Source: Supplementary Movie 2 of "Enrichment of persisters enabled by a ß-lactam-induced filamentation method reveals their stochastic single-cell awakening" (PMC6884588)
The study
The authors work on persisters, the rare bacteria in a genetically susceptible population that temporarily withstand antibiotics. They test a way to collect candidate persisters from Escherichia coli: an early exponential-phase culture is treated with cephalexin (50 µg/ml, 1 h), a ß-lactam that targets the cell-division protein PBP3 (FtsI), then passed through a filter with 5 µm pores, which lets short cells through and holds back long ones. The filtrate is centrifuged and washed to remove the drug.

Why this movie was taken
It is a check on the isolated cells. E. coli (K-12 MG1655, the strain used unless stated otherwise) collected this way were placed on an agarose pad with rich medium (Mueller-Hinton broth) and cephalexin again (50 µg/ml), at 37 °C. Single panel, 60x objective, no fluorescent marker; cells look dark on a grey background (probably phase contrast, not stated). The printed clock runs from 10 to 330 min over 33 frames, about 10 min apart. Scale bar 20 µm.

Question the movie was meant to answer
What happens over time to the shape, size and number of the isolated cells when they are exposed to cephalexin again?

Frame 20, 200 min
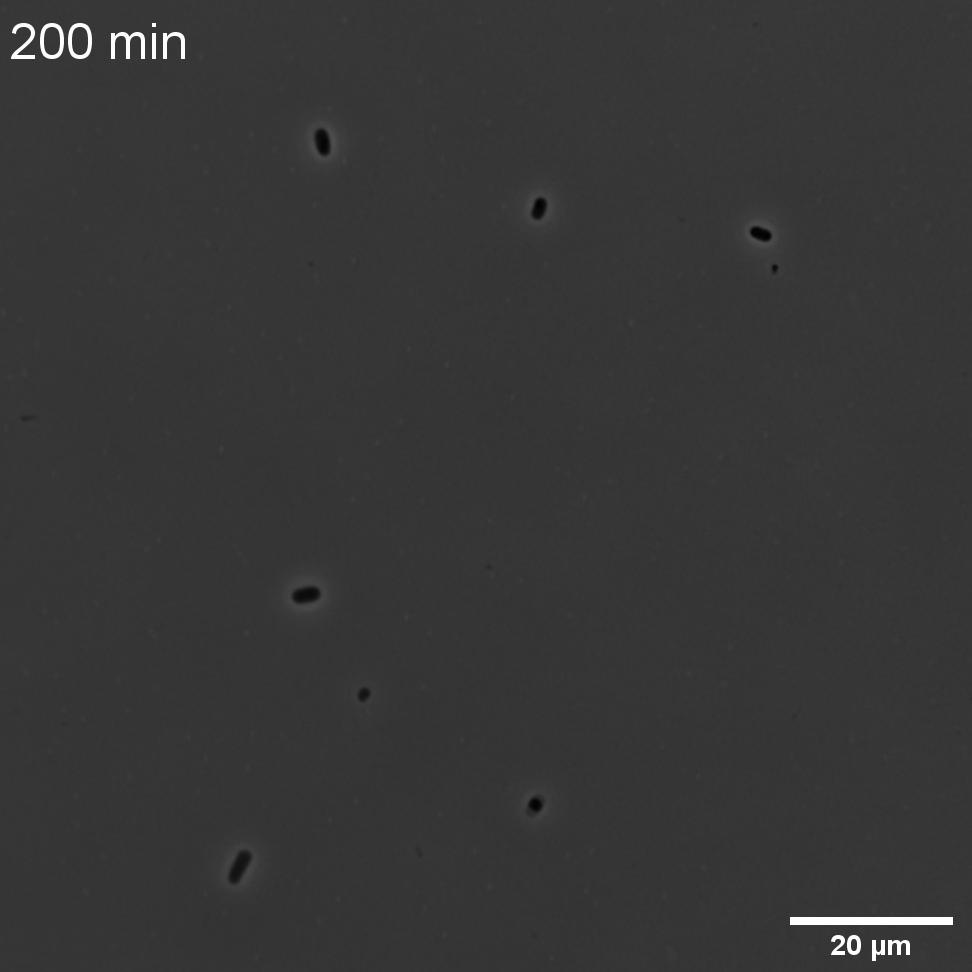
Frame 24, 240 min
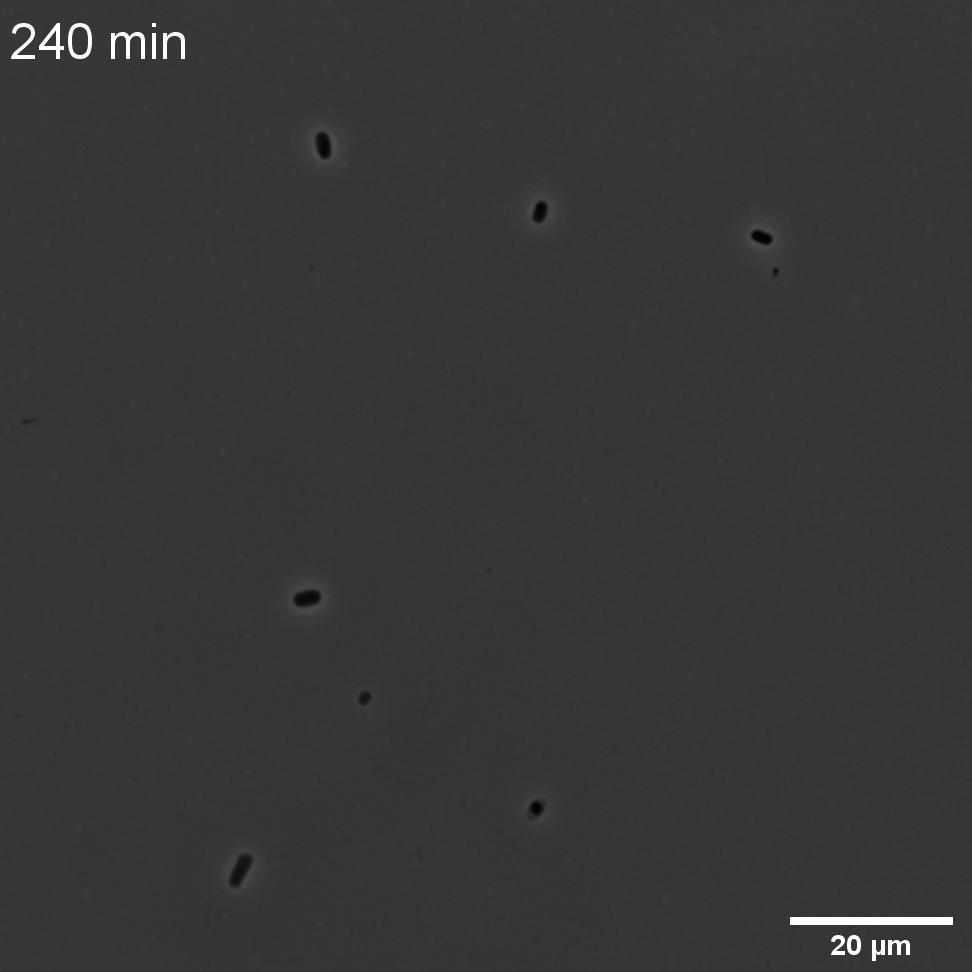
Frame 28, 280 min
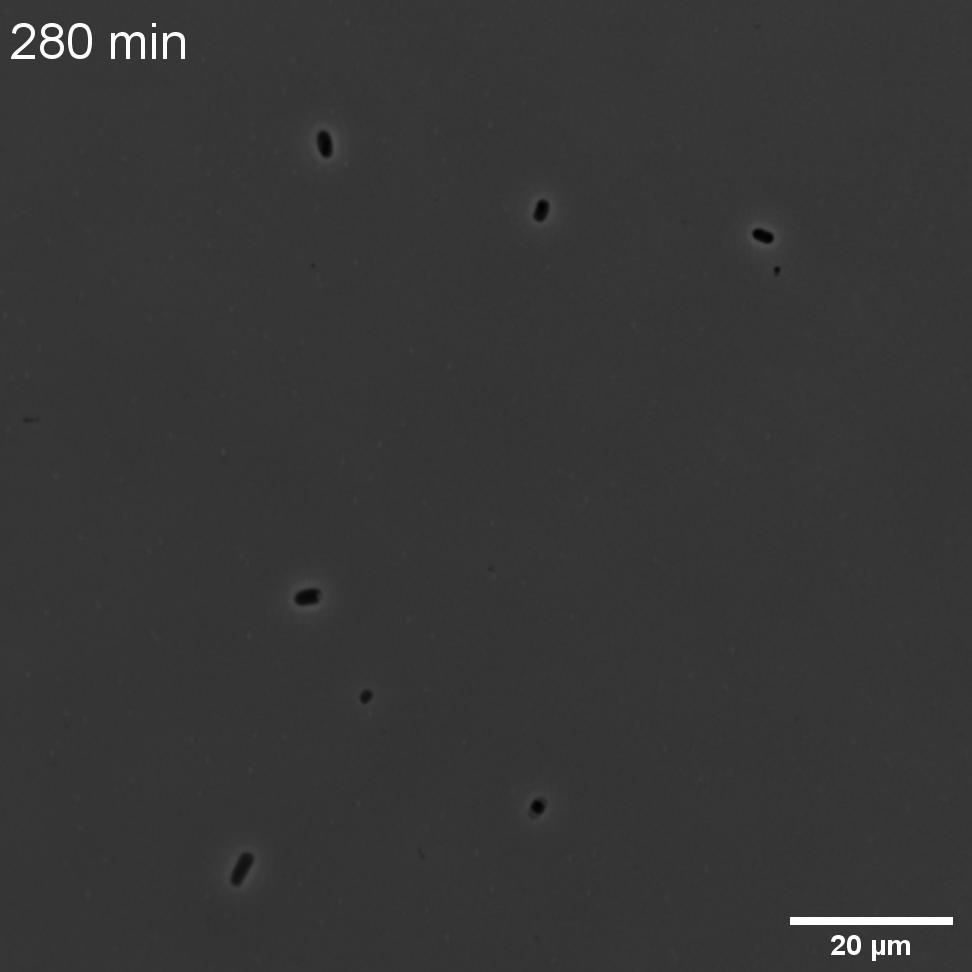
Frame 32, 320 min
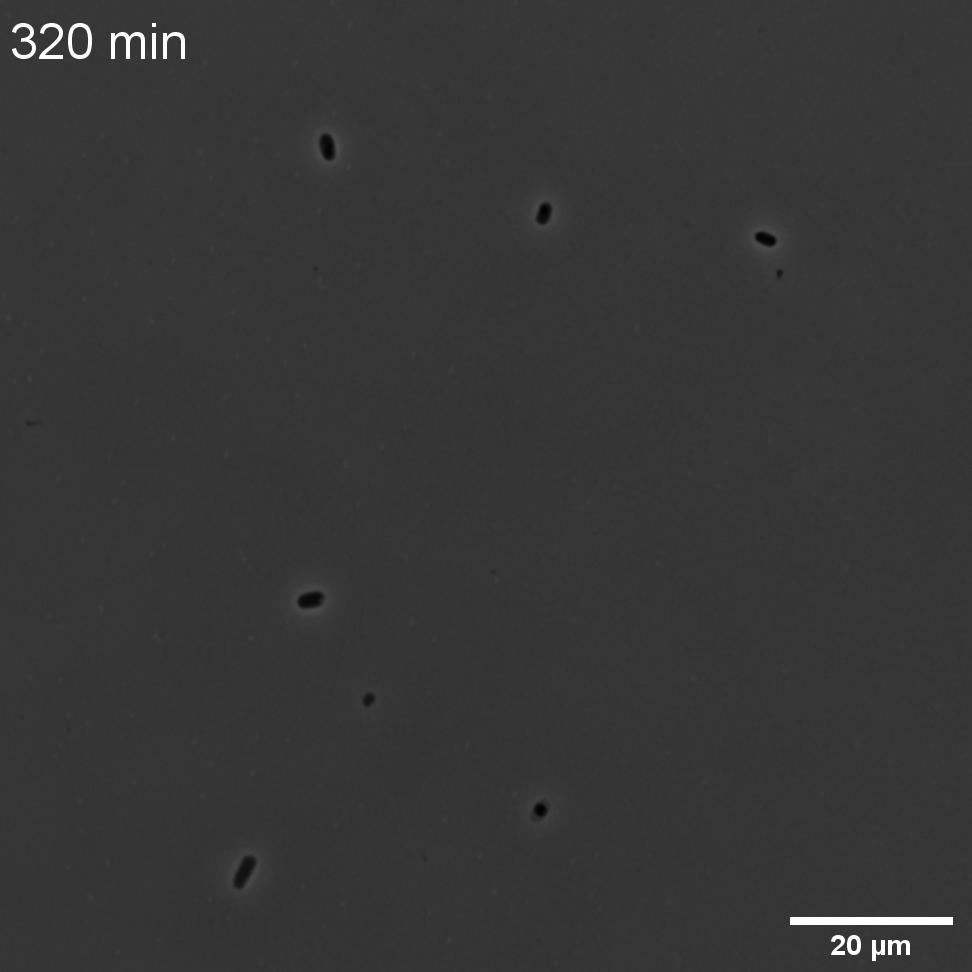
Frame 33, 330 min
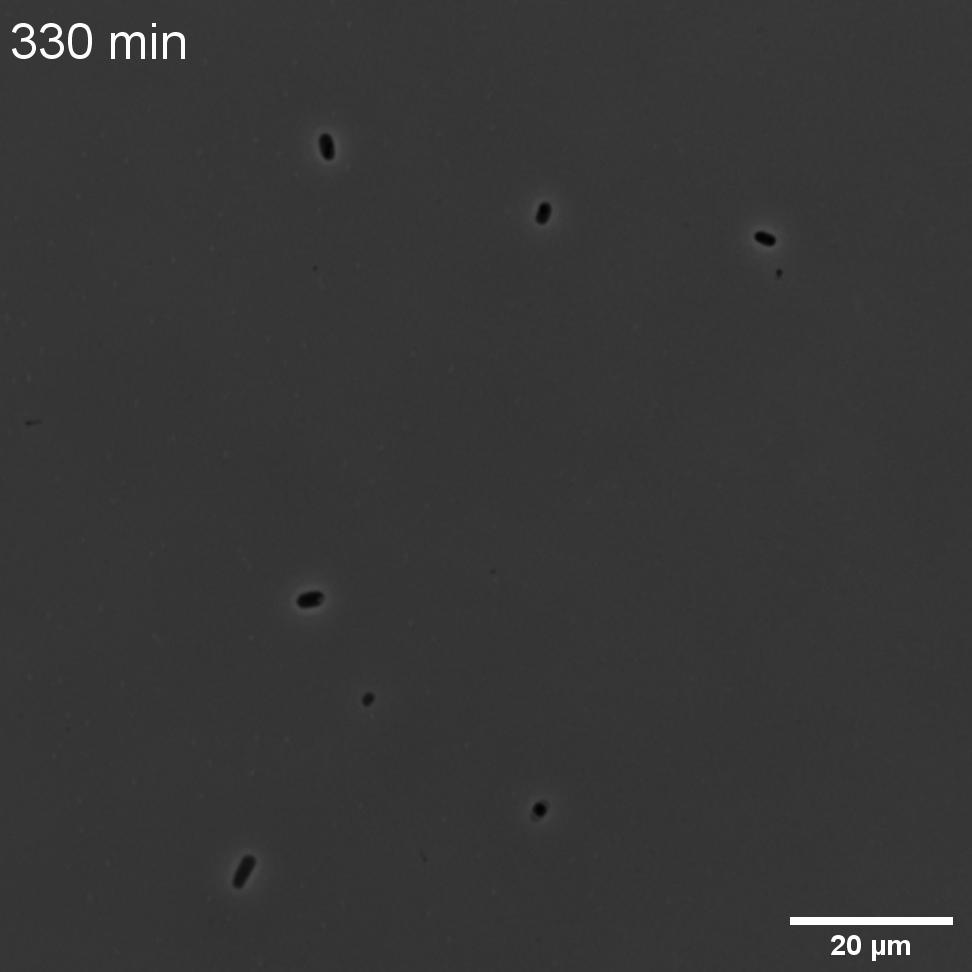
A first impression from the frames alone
The bay partly refills over about 30 min, then persists, without elongation. Frames show: from its palest state at 290 min the bay shrinks and darkens through 300–320 min, leaving a small pale patch at 330 min. Overall length does not change. Inference: partial re-expansion of the cytoplasm would need a membrane that still retains solutes, and could mark residual osmotic control or an early, failed step toward waking. Passive water movement, leakage of cytoplasm into the gap, or a rotating inclusion would give the same images. A reversible event is more informative than a one-way collapse because it separates this cell from a simply leaking one.

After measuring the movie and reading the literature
A persister candidate's end dents, then half refills
In one of six measured, non-growing E. coli rods isolated with an antibiotic, one end turned pale between 270 and 290 minutes and then regained about half of its lost darkness over 30 minutes without growth; the cause is untested.

What is untested comes first: no membrane dye, death stain, osmotic test or drug washout exists for this cell, so the cause and the cell's fate are open.

What is seen: in Movie 2, 1 of 6 measured rods changes late. Between 270 and 280 min its right pole turns pale in a bay-shaped patch, largest at 290 min, which then partly darkens. Phase density at the pole falls to 57% of its earlier value (baseline scatter 1.6%), rises to 82% at 320 min and is 79% at 330 min: about half the loss is regained, then recovery stalls. None of the 5 neighbours shows such pixels in late frames, sharpness is roughly steady, and no frames repeat. The first reader's description holds, except that the dark part of the cell did shorten and partly recover; the cell never grew.

What it may mean: the dark edge moves in by about 0.6 um and most of the way back, and the rest of the cell is densest when the pole is palest. I read this as cytoplasm leaving the wall at one pole and partly re-expanding (about 55%). Several measurements go against a clean version of this. At 280 min the pole had lost a quarter of its density while the rest had gained almost nothing; the gain never covers more than about 30% of the loss; core density peaks one frame late and does not fully relax; and the whole cell ends about 5% below its earlier level, only partly matched by neighbours. A brief leak that resealed (about 27%) fits these points, and a turning inclusion or rolling cell (about 13%) is not excluded. Osmotic control and a failed waking step are not shown.

Comparison: in Movie 1, 2 of 2 filament poles examined lose cytoplasm one way for about 200 min with no refill, so polar withdrawal itself occurs in cells the authors regard as dying; only the reversal sets this cell apart, over 40 min of follow-up. In Movie 3, 0 of 4 dense non-growing rods followed showed it. My automatic search failed its positive control, so rarity elsewhere is not established.

Source and literature: the passages read, Figs 1 and 2 and the supplementary PDF do not mention it; Fig. 2b, the figure of this experiment, is too small to show it. Polar detachment with recovery over 15-20 min or more is known after osmotic shock (PMC3325977). What is left as new is one event without a deliberate shock in a non-growing cell in drug, which may be viable but non-culturable rather than a persister. It is a single-cell anecdote and a new case of a known kind.

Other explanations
1. Brief membrane breach with leak and resealing, or leaked cytoplasm seeping into the gap (about 27%): predicts the sudden loss at 280 min with no matching gain and the lasting deficit, both seen; against it, the rest of the cell densifies at 290-300 min and relaxes, and the dark edge moves back out. 2. Moving or rotating pale inclusion, or the cell rolling so that an off-axis bay looks smaller (about 13%): not excluded by one focal plane; the left edge and, by eye, the orientation do not shift. 3. Pad drying or global osmotic change as sole cause (about 3%): 0 of 5 neighbours show a bay. 4. Focus or compression (about 2%): neighbours sharp, signal far above noise. Slow death is not a separate mechanism; it is compatible with the best explanation and with rival 1. In Movie 1, poles of filaments that the authors regard as dying withdraw for about 200 min with no refill.

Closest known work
Nearest opened: PMC3325977 (passages), Pilizota and Shaevitz 2012. Same: E. coli cytoplasm detaches mostly at the poles after hyperosmotic shock and recovers, with a fast phase of about 15-20 min and, for large shocks, hours more. Differs: imposed sucrose shock. Left as new: one asynchronous, partly reversed event with no deliberate shock, in one non-growing cell in cephalexin. PMC8372035 (passages): cephalexin-treated cells bulge and lyse; untreated cells shrink about 7% in length with sorbitol and recover. Differs: no spontaneous polar bay in the passages read. PMC11774018 (passages): slow peptide killing of non-growing E. coli with dyes; nothing on polar refill in the passages read; its reference list includes Schink et al. 2024, on ion homeostasis that maintains plasmolysis in starving bacteria (title only, not opened). PMC8386018 (abstract only, not opened): tip plasmolysis in nlpI and mlaE mutants by electron microscopy. From memory, not found by my searches: starvation-induced cytoplasmic shrinkage in E. coli; melittin permeabilisation and resealing. These could reduce novelty further.

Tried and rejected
Focus loss, repeated frames, a shared pad effect (0 of 5 neighbours) and growth or waking within the film (no elongation). The automated search for transient pale patches was discarded: it failed its positive control and picked up motion. Late brightening of one Movie 3 rod (865,457; up to 20 levels per frame in frames 41-45) was set aside as probably the halo of an arriving colony because no bay is visible; this was judged by eye. Movie 1 poles only withdrew: tail from about 2 to 35 px, frames 41-62.

